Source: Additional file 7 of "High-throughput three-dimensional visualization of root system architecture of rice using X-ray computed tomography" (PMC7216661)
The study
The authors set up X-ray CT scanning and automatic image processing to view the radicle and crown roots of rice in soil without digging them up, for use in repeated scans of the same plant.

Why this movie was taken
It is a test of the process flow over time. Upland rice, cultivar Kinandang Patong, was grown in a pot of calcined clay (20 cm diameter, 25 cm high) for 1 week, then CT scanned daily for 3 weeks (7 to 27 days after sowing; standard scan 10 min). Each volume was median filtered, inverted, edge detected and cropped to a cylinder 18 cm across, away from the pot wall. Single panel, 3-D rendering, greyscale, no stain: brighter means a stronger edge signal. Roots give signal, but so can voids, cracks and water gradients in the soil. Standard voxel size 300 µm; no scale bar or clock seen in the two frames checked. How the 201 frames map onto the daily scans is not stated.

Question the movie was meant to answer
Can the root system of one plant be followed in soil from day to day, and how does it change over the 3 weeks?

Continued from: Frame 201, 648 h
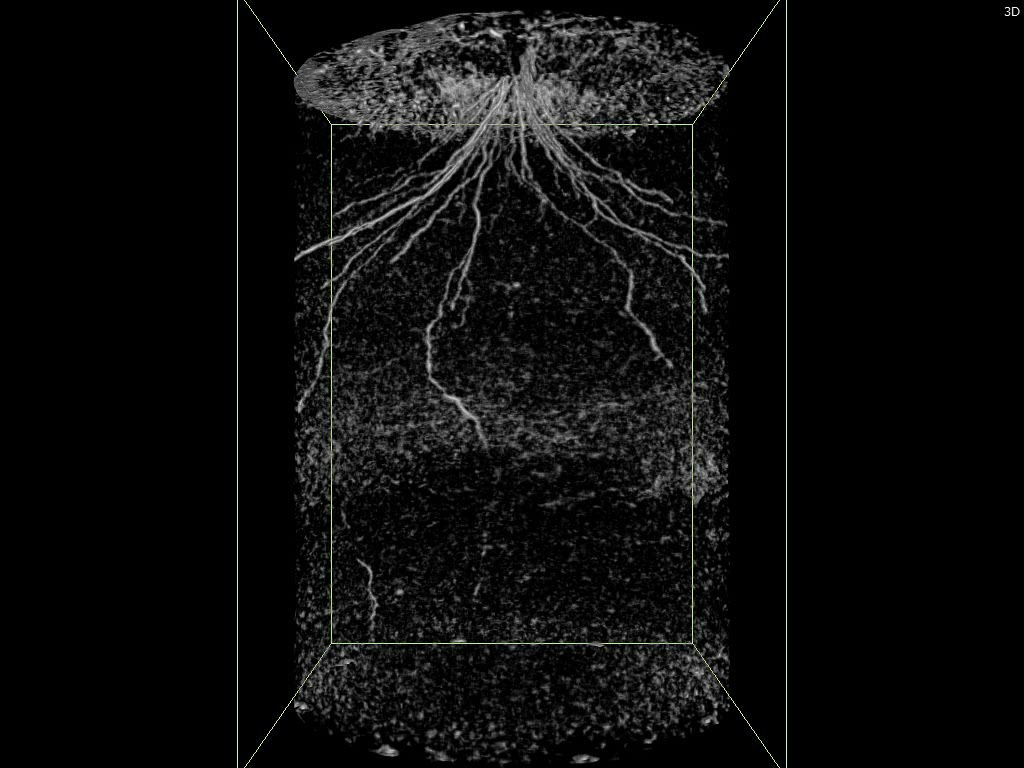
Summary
A rice seedling starts with a radicle, then replaces it functionally with crown roots that arise in succession from the stem-base nodes. Each tip's meristem and elongation zone push it through soil, while gravity-directed auxin and physical obstacles steer it. At 168 h one thin, probably radicle, axis reached about a fifth of the soil depth and showed no clear advance afterwards. The stem base splayed into root bases by 211 to 221 h, and several crown roots, about 4 cm long, were continuous by the 264 h scan. Two of these lengthened by roughly 1.2 to 2 cm a day without a pause, to nearly a third of the depth by 338 h and almost half by about 410 h; a third reached half by about 456 h. The deepest then bent sideways near mid-depth and slowed to about half a centimetre a day, but still reached nearly two-thirds by 600 h, while the other two met the side of the scanned cylinder. From 437 h shallow and intermediate roots accumulated, and by 617 h at least a dozen fanned from the base. After 610 h new strands appeared deep in the pot, one lengthening to more than nine-tenths of the depth by 648 h.

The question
The movie answers it largely yes, for thick roots. It behaves as 21 daily scans dissolved into one another, ten frames a day, while the pot makes a full turn every four days. The plant can therefore be compared from one side every four days, as at 264, 360, 456, 552 and 648 h, and the long crown roots keep their bends from the second week to the end. Growth can be read only from scan to scan: change within a day is a dissolve. A later study of 7 to 27 day scans, apparently this series, followed 26 roots, found their number rising linearly, and found one root already full length at day 7 (PMC9733169). Fine laterals, the late radicle and anything outside the 18 cm cylinder remain out of reach.

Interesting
1. The deepest root turns sideways and slows about threefold near the mid-depth soil band, then steepens beneath it. A packing or moisture step may have done this. The bend and slowing are measured, the cause is not; nearness to the pot wall is another candidate. Uniformly packed pots, or pots with a band placed on purpose, plus penetrometer and moisture readings, would test it.

2. Axes visible early became the deep ones, while many later roots end shallow or at intermediate depth. Growth angle may differ with node of origin, or younger roots may have had less time or left the crop sideways, as the hooked root seems to. I am moderately sure of the pattern. Tracing each root to its node at matched root age, and comparing lines with and without functional DRO1, would separate these.

3. A deep wavy strand appears between the 600 and 624 h scans and gains about a centimetre at its lower end in the last day, and a beaded thread appears below the deepest root. The first is probably a root that left the crop, followed the pot wall and re-entered; the second may be the deepest root's thin continuation. I am fairly confident that the strand is a growing root, less so which one. Reconstructing the full, uncropped pot and then washing out the roots would decide.

